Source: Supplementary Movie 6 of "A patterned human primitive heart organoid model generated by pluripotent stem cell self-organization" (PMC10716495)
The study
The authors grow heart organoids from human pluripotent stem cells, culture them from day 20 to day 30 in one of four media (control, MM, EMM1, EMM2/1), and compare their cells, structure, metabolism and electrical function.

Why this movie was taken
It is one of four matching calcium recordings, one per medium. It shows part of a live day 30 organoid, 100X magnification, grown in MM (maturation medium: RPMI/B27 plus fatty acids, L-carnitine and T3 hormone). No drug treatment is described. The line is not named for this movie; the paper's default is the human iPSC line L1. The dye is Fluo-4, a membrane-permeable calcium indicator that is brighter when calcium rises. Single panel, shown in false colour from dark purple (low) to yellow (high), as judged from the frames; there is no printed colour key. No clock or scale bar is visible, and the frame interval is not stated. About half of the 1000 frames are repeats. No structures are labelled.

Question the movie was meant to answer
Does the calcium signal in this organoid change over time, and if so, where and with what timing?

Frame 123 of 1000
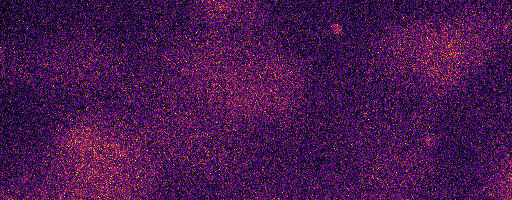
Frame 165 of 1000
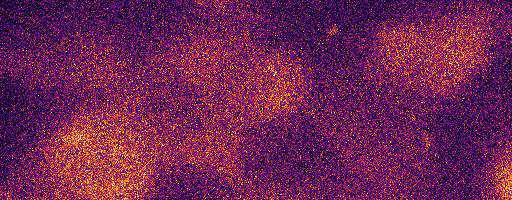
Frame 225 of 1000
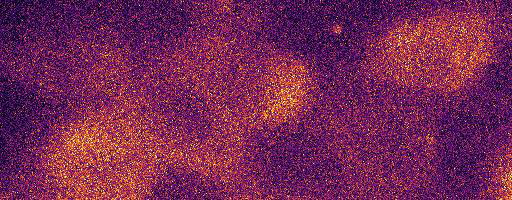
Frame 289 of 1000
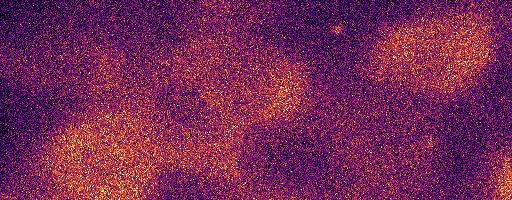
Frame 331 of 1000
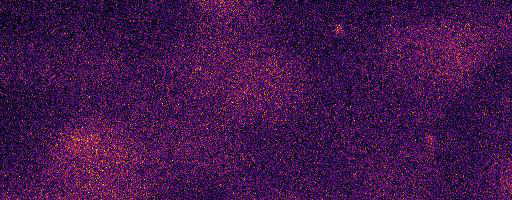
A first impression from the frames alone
One small site releases calcium in every rest but neither recruits its neighbours nor shifts the beat. Seen: after the first shared beat, this site brightens at least once in every rest (clear near 85, 151, 193, 263, 317, 471, 525, 649, 725, 783 and 951). Near 285, 411, 600, 853 and 914 it runs into the next beat. Shared beats stay about 63 frames apart whether the site leads by a few frames or by more than 30. Known: calcium-overloaded or leaky sarcoplasmic reticulum can discharge spontaneously, and coupled resting neighbours can absorb the resulting current. Inference: a store-driven release that stays below tissue threshold is likelier than a second pacemaker. A weakly coupled self-firing cell is not excluded. The background does not mention ectopic local events within a regularly beating organoid.

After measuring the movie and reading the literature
Extra local calcium flashes between organoid heartbeats
In one recording of one lab-grown human heart organoid, a small patch flashed with calcium by itself in all 15 rests between shared beats, without firing its neighbours or measurably changing the beat; the cause was not tested, but a single heart cell releasing stored calcium is the likeliest explanation.

The cause cannot be tested with this material: there is no voltage signal, no drug and only one organoid per medium. What can be tested is whether one patch releases calcium alone between shared beats.

It does. A bounded territory at the right of the central patch brightens in 15 of 15 full rests, with 17 clear events standing 8-24 noise units high. Each reaches about half the site's beat amplitude and lasts about 100 ms. In 11 isolated events no other region reached a quarter of its beat response. Small rises do appear right beside the site, in up to 7 of 11 events, and could be blur or weak spread; distant regions show none. The beat, every 63.0±1.1 frames (0.63 s at the stated rate), does not depend on when the site last fired: 15 intervals, 0±1.2 frames over a 30-frame phase range. One correction: the site is the strongest, not the only one. The lower-left cell and another spot flash at other times. Of three other movies, only the control shows sporadic local flashes, and none shows a site firing in every rest.

Store release in one coupled cell is favoured, at about 60%. Its next beat is smaller when it closely follows a release (rho=0.74 in 15 beats, surviving removal of time trend), and its timing is irregular (CV 0.32). Evidence against certainty is real. The apparent growth of releases with recovery time fades when the first event is dropped. The neighbours' beat height also leans the same way, so part of the effect may be shared. The rise looks wave-like on average but not event by event. Refractoriness of a local action potential would explain the smaller beat equally well. 'Does not shift the beat' does not choose between them either, because one cell far from the pacemaker would hardly shift it. Five last events fall 3-5 frames before the beat, a pattern seen after the fact and left open.

In the passages and figures examined, the paper does not report this: it calls transients regular, its MM trace has flat rests, and cells were hand-picked and averaged. The kind of event is known: cell-confined diastolic waves in drug-treated rat trabeculae (PMC6062622) and repeating sparks in human iPSC cardiomyocytes (PMC3567046). What remains new is one untreated organoid example with a measured bound on beat shift. Its practical point, an inference, is that a 'regular' organoid trace may depend on which cell was circled. Simultaneous voltage and calcium imaging with ryanodine-receptor block would decide the cause.

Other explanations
1. Weakly coupled self-firing cell (local action potential): about 28%. For: half beat amplitude, fast rise (about 50 ms), and refractoriness explains the smaller next beat. Against: irregular recovery (CV 0.32) and site-to-site intervals of 24-95 frames, though neither excludes it; the site also rises in every shared beat, so it is driven by the tissue. Decisive voltage test cannot be run.
2. A separate overlying or non-muscle cell blurred over the patch: about 8%. Against: strong beat response at the same pixels and ~100 ms events, fast for non-excitable cells (established knowledge).
3. Motion, focus, noise or display artefact: about 2%. Against: 11 of 11 isolated events above null while far regions show 0 of 11.
4. The site helps start the beat: about 2%. For: 5 of 15 last events lead the beat by 2.9-4.7 frames, more than a uniform-phase model gives (1.0 expected, p=0.0016), noticed after the fact. Against: those intervals are not clearly shorter (62.6 vs 63.2, p=0.25), and 10 of 15 last events do not lead closely.
The lack of beat shift does not separate 1 from the leading account: one cell far from the pacemaker would hardly shift it either way.

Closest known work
Nearest opened: PMC6062622, rat trabeculae with isoproterenol and caffeine: diastolic calcium waves in some myocytes and not others, at different times; neighbours described as a sink. Same: cell-confined release between beats in coupled muscle. Differs: adult rat, drug-provoked, waves synchronise and trigger extra contractions.
PMC3567046 (opened): untreated hiPSC cardiomyocytes, Fluo-4 sparks repeating at the same sites. Differs: subcellular sparks in dissociated cells or small clusters, no tissue beat.
PMC3069979 (opened): hiPSC-CM transients depend on a ryanodine-sensitive store; feasibility only.
PMC4290493 (opened): intact mouse heart; variation between neighbours, cites a safety margin against spontaneous release.
PMC13351706 (abstract only): model; single-cell events often benign by source-sink mismatch.
PMC2967435 and PMC2931729: tried, not in the open collection.
Left as new: one example in an untreated human heart organoid, firing in 15 of 15 rests, with a measured bound on beat shift. Nine searches of open papers found no equal.

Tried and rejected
- Came out against or weak: release size vs recovery is not robust to dropping the first event or restricting the sample; neighbours' beat height partly follows lead too (p=0.05); small rises next to the site in up to 7 of 11 events; wave-like spread inconsistent across events.
- First cross-movie detector missed the site itself and was discarded; replaced by one that finds it.
- EMM1 and EMM2/1 detections unconvincing on difference images; many control detections are motion or moving edges.
- Colour-table inversion is approximate (median distance 32), so amplitudes are relative.
- Wave speed: no pixel size, not computed.
- Next-interval phase effect: rho=0.40, p=0.16, n=14, not claimed.
- Site starting the beat: not supported, post hoc cluster noted.
- Cannot be run: voltage imaging, ryanodine-receptor or If block, gap-junction block, replicate MM organoids.

